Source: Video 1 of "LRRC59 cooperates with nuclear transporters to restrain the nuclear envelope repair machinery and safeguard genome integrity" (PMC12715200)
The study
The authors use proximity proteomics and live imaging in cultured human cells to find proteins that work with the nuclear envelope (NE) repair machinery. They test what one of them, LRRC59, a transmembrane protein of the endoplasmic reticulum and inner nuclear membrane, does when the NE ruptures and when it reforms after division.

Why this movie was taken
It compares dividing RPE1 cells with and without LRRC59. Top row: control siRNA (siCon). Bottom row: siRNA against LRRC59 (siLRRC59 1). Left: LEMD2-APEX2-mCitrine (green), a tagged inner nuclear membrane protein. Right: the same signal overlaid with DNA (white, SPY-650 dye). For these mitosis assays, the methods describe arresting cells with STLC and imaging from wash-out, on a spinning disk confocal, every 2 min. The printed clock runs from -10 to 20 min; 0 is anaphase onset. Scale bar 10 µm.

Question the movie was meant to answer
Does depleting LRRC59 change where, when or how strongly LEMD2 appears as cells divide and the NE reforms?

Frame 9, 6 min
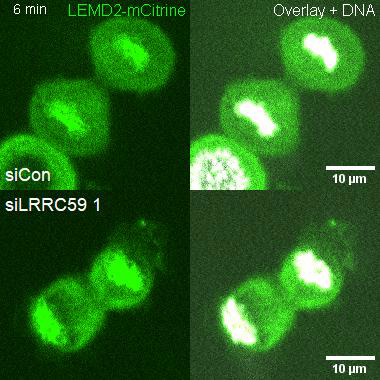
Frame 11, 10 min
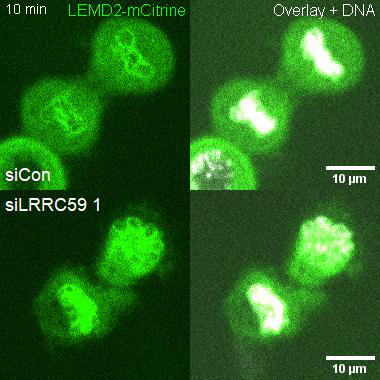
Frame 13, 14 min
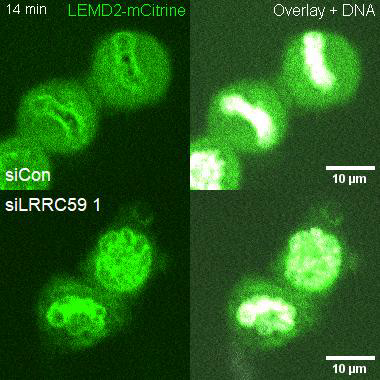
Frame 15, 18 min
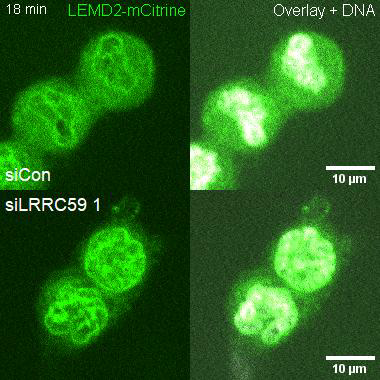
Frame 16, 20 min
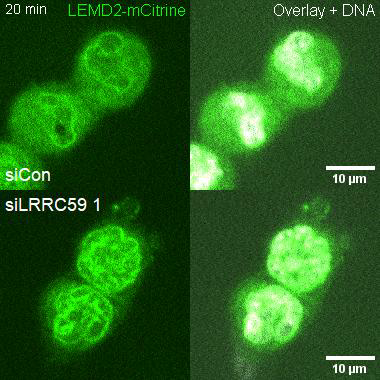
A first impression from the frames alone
Without LRRC59, LEMD2 recruitment starts on time but does not switch off or clear. Frames: both cells load LEMD2 between 2 and 4 min. By 6-10 min the control goes from a central patch to thin rims around dark chromatin, while the depleted cell covers nearly the whole of both discs and still has thick, bright strands at 20 min. The edge-on depleted sister is as bright as the face-on one at 10-16 min, so viewing angle alone does not explain the excess. Known: LEMD2 binds BAF and works with CHMP7/ESCRT-III at the reforming envelope, and CHMP7 loss leaves LEM2 enriched there in other human cells. Inference: LRRC59 may limit LEMD2 accumulation or promote its dispersal, rather than deliver it.

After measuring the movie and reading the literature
Without LRRC59, LEMD2 lingers on new nuclei
In the one filmed pair of daughter nuclei with little LRRC59, the membrane protein LEMD2 arrived at the normal time but stayed brighter and faded less than in the one control pair, as the source paper reports and plots for many cells.

What could not be tested comes first. Each mitosis movie shows one cell per condition, in one plane, with saturated green. No tool here can supply whole-volume signal, mitotic CHMP7, photobleaching or mitotic re-expression, so mechanism is untested by me.

LEMD2 settles on chromosomes after they part, helps recruit the membrane-sealing machinery, then disperses (established). In Movie 1 both conditions start together: near 90 at 2 min, 170-187 at 4 min. Afterwards control daughters fall to 114-127 by 20 min, while 2 of 2 depleted daughters remain at 165-191 from 6 to 16 min, one reaching 192, and end at 145-158. The edge-on depleted sister matches its face-on sister at 10-16 min and exceeds aspect-matched controls at 8 min, so angle alone fails. Clearing is incomplete, not absent: brightness falls about 17-24% from peak.

Video 2 supports only part of this. Four minutes after sisters visibly part, depleted chromatin is dimmer than control (about 90 against 148-161). It peaks 2-4 min later, no higher (127 and 151 against 148 and 161). So neither on-time arrival nor excess peak repeats there. Persistence does: 2 of 2 depleted nuclei keep 57-66% of peak mean against 39-47%, and their internal strands stand out at 116 min (98th percentile/median 3.13 and 2.69 against 1.48 and 1.43). Area-summed signal is split, one depleted nucleus below controls and one above, so this is uneven retention rather than demonstrated greater total. In the rupture movie, one depleted patch keeps 157 bright pixels at 72 min, while the one control patch drops from 66 to 2 by 32 min.

The claim's strength comes from the paper. Fig. 4e shows this cell pair and Fig. 4f averages 110 control, 64 and 66 depleted cells. The text reports greater recruitment and residence, failure to resolve, and disturbed "timely dispersal". Supp Fig 3 shows unchanged LEMD2 levels and similar CHMP7 and CHMP2A phenotypes. Fig. 5 extends it to ruptures, with rescue by full-length LRRC59 only. Persistent LEM2 after CHMP7 loss was published in HeLa in 2021.

Seen: on-time loading, excess and incomplete fading in one filmed cell; retained strands in another. Reported by the paper for populations: greater and longer loading. Inferred: restraint through LEMD2-CHMP7. Because depleted curves in Fig. 4f also decay, "does not switch off" goes too far. The finding is real, its inference supported, and already the source paper's conclusion; interest is low.

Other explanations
1. Viewing angle alone, 5%. Inflates the upper sister's area, but the aspect-matched lower sister is brighter than controls, and many cells with two siRNAs agree (Fig. 4f). No z-stack, so whole-volume signal is untested.
2. Higher LEMD2 expression, 3%. Blots show no change (Supp Fig 3c). For it: brighter depleted metaphase cytoplasm. Single-cell expression is unmatched.
3. Display clipping, 2%. It mostly hides excess; less saturated Fig. 4e shows the same.
4. Delayed exit, compact nuclei or stressed cells as sole cause, 5%. For it: one Video 2 daughter stays small, and its area-summed LEMD2 at 116 min (210k) is below both controls (270-278k), while its sister's is above (333k); depleted cells proliferate less (Fig. 5g). Against: the sister expands fully and still holds bright strands, and Video 1 depleted nuclei expand early.

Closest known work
Nearest: PMC12715200 (source, opened): same cell pair, result and interpretation. Left as new: nothing beyond my caution that the plotted signal partly decays.
PMC8324300 (eLife 2021, passages opened): HeLa, CHMP7 depletion gives persistent LEM2 at the reforming envelope and interphase defects; IST1 depletion does not. Same phenotype, different protein and cell line; no LRRC59.
PMC7139201 (Dev Cell 2020, passages opened): fission yeast S. japonicus, ESCRT-III/Vps4 releases Lem2-Nur1 from heterochromatin. Related logic, different organism.

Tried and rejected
Fixed-threshold and Otsu DNA masks gave the same direction. Whole-cell totals not used: clipping, neighbour overlap, single plane. Video 2: one depleted mask merged with a neighbour at 90-108 min; repeated with watershed splitting, which removed the merge but split some nuclei at 44-60 min (control A at 44-46, depleted A at 52-60), so those values are not used. Chromatin/cytoplasm ratio not used in Video 2 because control cytoplasm thins as cells flatten. The control rupture tracker drifts along the rim after about 32 min, so later control values only mark absence of a patch. My earlier phrase "pre-anaphase chromatin signal matches" was wrong for clock 0; true metaphase values, -10 to -6 min, are 37-42 control and 31-35 depleted. Searches gave no other LRRC59-LEMD2 mitosis paper.

